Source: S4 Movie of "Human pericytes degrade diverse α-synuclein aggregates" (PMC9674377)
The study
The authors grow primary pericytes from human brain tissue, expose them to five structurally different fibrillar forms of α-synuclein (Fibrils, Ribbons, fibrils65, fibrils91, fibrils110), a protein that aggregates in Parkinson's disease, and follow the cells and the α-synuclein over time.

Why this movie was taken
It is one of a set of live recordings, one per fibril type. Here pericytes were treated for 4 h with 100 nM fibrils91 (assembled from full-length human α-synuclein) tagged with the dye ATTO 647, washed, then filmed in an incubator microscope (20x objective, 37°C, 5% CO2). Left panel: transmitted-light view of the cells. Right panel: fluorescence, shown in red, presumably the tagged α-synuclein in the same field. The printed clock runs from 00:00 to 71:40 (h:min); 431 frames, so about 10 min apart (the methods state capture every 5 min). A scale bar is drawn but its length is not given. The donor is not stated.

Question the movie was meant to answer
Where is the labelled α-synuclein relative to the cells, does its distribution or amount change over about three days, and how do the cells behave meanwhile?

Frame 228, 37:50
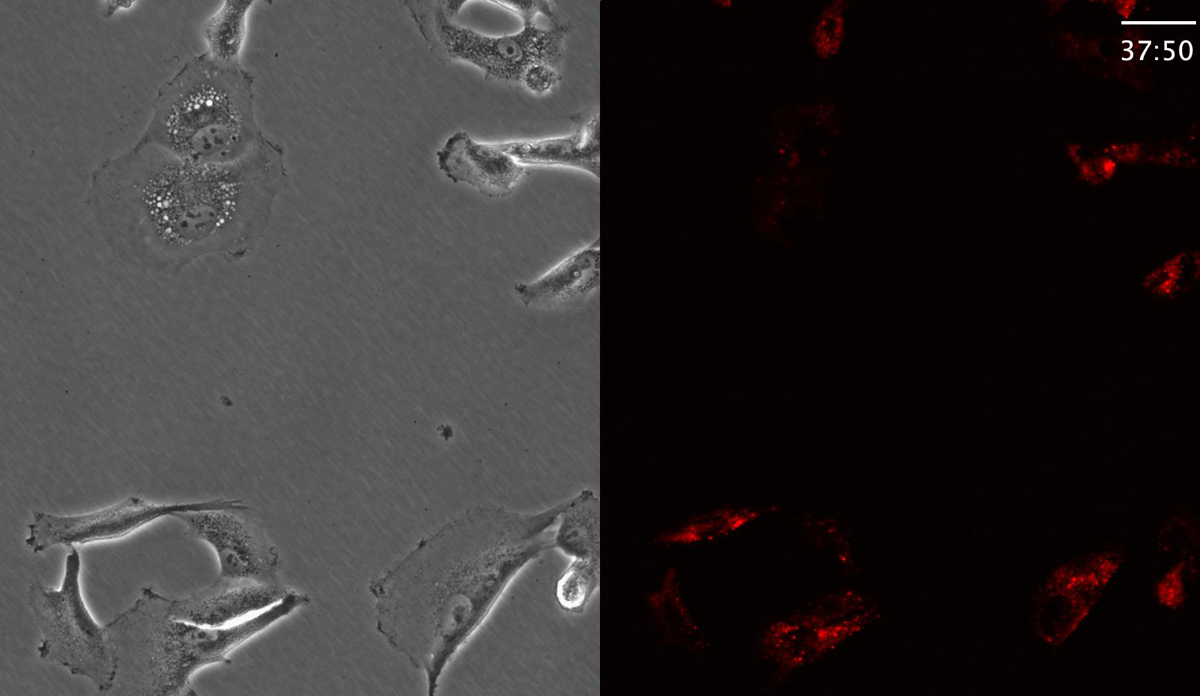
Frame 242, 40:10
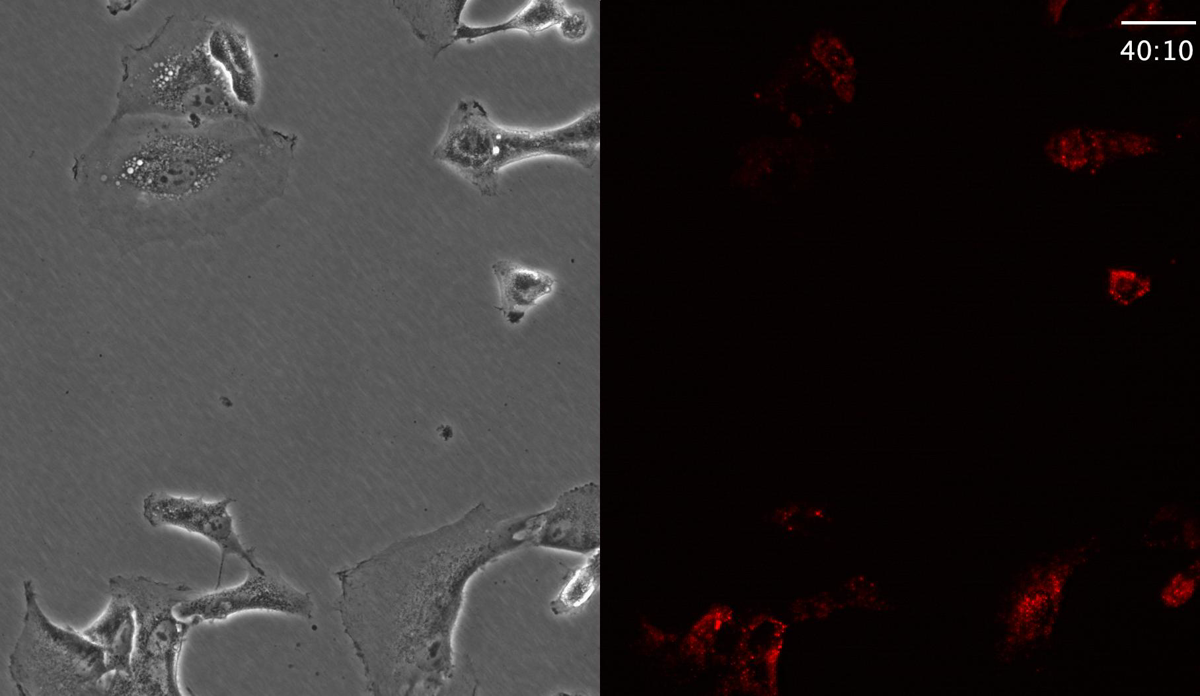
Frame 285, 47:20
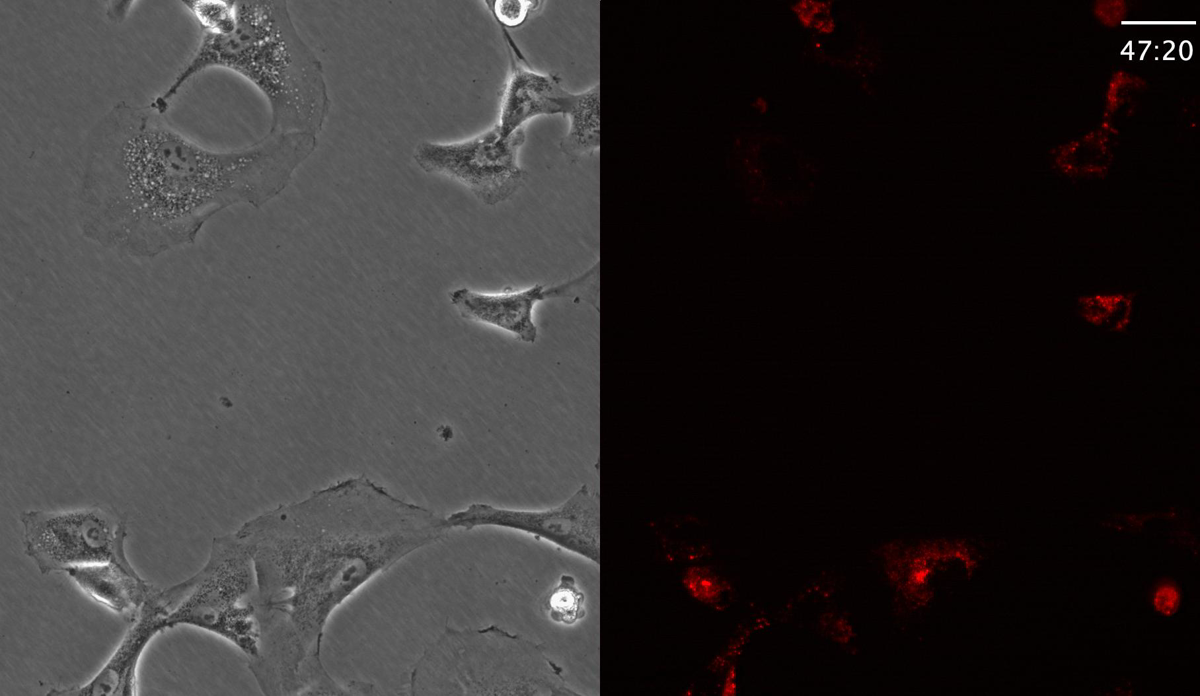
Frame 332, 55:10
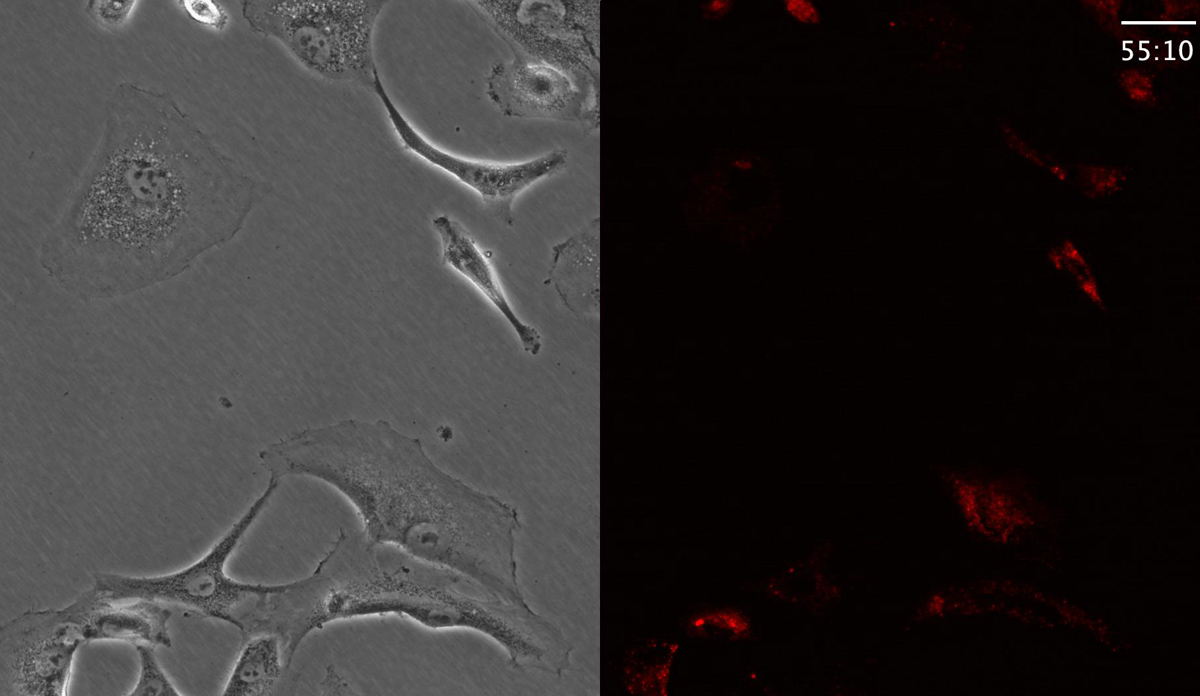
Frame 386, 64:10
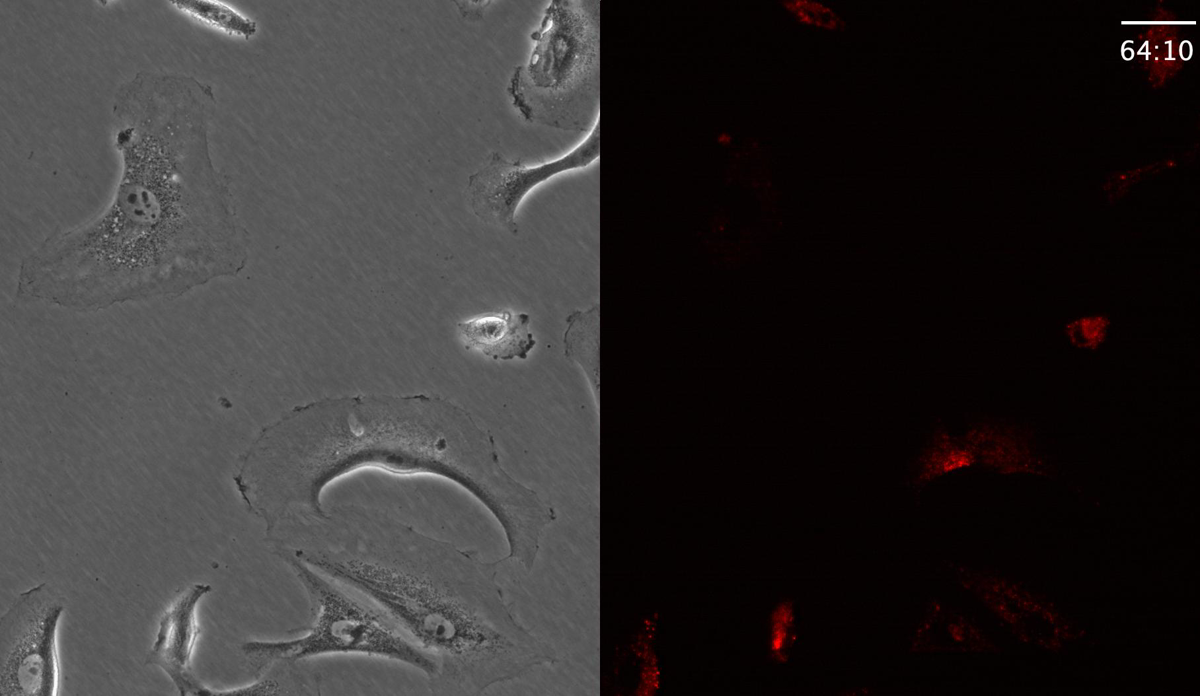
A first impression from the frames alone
A labelled, phase-dark clump is passed from one pericyte to its partner at the tip of a process. Seen: a compact clump that is phase-dark and strongly ATTO 647-positive sits at the tip of the upper cell's process at about 47:20, meets the partner by 49:00, is let go by 50:20 and then moves with the partner, lying beside its nucleus at 55:10. Most other contacts in the movie end with no visible sharing, so this is a discrete hand-off rather than equalisation between cells. Established: pericytes in other cultures passed alpha-synuclein particles along bridges formed as cells parted. Inference: the phase-dark body suggests a package such as a membrane remnant, residual body or large aggregate, not free fibrils. The movie does not show whether it was swallowed or stuck to the surface.

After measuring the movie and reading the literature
Labelled clump changes hands as pericytes part
In one pair of brain pericytes, a compact lump of labelled alpha-synuclein held for hours where the two cells touched stayed with the other cell when they parted, and was still there, hardly dimmed, about 22 hours later.

What cannot be settled comes first. There are no z-sections, membrane or lysosome markers, so this movie cannot tell whether the clump was inside a cell or stuck to it. While it lay between the touching cells nobody can say who owned it. And this is one event, in one pair, in one of five movies viewed.

Two weakly labelled, vesicle-rich pericytes share the upper left of the field. While they are apart (frames 198-210) a red cluster lies beside the upper cell's nucleus. They touch by about frame 214-219. By 230-234 a compact phase-dark, labelled body lies at their border, nearer the upper nucleus (15-29 px at 222-242) than the lower (66-95 px). It slides along the border for hours. From frame 276 the upper cell withdraws and a straight strand is drawn out; the clump sits at its far end, on the lower cell's margin, and comes off at 296-298. It then stays with the lower cell to the last frame, about 22 h. Its signal hardly changes: medians 4441 at the start, 3892 at the border, 4393 at the end.

I tested whether it is one object. From one starting point, with no guided path, a linker requiring dark and red together followed it across the separation in 60 of 63, 62 of 65 and 65 of 68 linked frames at three search radii; after it, 113 of 117 frames linked with no competitor. Against this, linking backward failed at two of three radii, a linker without the dark requirement jumped to a neighbouring spot, and frames 222-230, beside a bright companion spot, agreed in only 4 of 9. The step from the perinuclear cluster to the border body is therefore the weakest.

So this is a parting, not a delivery to a newly met partner: the cells had touched for about 13 h. The clump is wider than the strand and was not seen running along it, so an open nanotube is not supported. Sliding, irregular outline and lack of dimming favour surface material, as do S1 and S2, where a labelled clump stays nearly in place while different cells come and go. Perinuclear positions leave an internal body possible. A similar body in this pair's bridge at 22 h hints at earlier exchange, but identity before frame 198 is not established.

The paper's figures 1-6, S1 Fig and the passages read do not report it. The nearest paper, from the same group, already shows a discrete alpha-syn particle retained as pericytes part. What remains is a single case with added fibrils.

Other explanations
1. Aggregate or membrane debris on the cell surfaces, kept by whichever cell adheres better (0.6 given a hand-off). For: irregular outline, slides along the border, does not join the granular pool, does not dim; labelled clumps in S1 and S2 (one followed in each) stay nearly in place while different cells touch and leave them. Against: perinuclear positions at 198-222 and 326-342.
2. Internal residual body or lysosome cluster pinched off or engulfed (0.4 given a hand-off). For: perinuclear positions, long retention, lysosome transfer known in neuronal cells. Against: no engulfment seen, no marker.
3. The clump already belonged to the lower cell, the upper one only touching it (about 0.15). For: at the lower cell's edge by 283; border ownership undecided; identity link weak at 222-230. Against: cluster at the upper nucleus while the cells were apart (198-210).
4. Lies on the dish (below 0.03). Against: moves with the recipient to the end.
5. Splice, focus or compression (below 0.02). Against: phase and red agree; no repeats in the window.
6. Midbody remnant of sister cells (below 0.1). No division of this pair noticed, but frames before 56 were not inspected closely.

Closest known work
Nearest: PMC5322400 (opened), same group, human brain pericytes: most tubes form as cells move apart, and a single alpha-syn-mCherry particle stays in the receiver to 486 min; only one exchange per recording in cells that showed any. Same: cell type, parting, one discrete retained particle. Differs: overexpressed fusion protein, not added fibrils. Left as new: one case with added fibrils91, a phase-dark body held at the contact for hours first, kept about 22 h.
PMC5719970 (opened passages): human astrocytes pass aggregates up to 5 um; very large ones by direct contact. Other cell, oligomers.
PMC8527836 (opened passages): microglia pass large aggregates through short thick projections in 40-60 min.
PMC8291706 (opened passages): fibrils transferred inside lysosomes between neuronal cells.
PMC12365025, PMC11473597 (search summaries): migrasomes on retraction fibres. PMC7619603 (search summary): microglial trogocytosis.

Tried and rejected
Red-peak tracking alone hopped and lost the clump. Step correlation with nuclei: upper r 0.69 at 222-245; lower r 0.09 and upper -0.23 at 245-275; lower 0.44 at 275-295; upper 0.65 and lower -0.12 at 295-310; both negative at 310-324; lower 0.41 at 300-334: not decisive and partly against. Unconstrained linker: 0 of 21 at 276-297; backward links failed at radii 16 and 25. Dark-and-red search in other movies returned zero because panels are reversed and merged, not evidence. Speck drift test picked different specks. Origin in a third, strongly labelled cell at 94-109 is unproven. My first draft gave 15-24 px at 222-242; the table says 15-29.

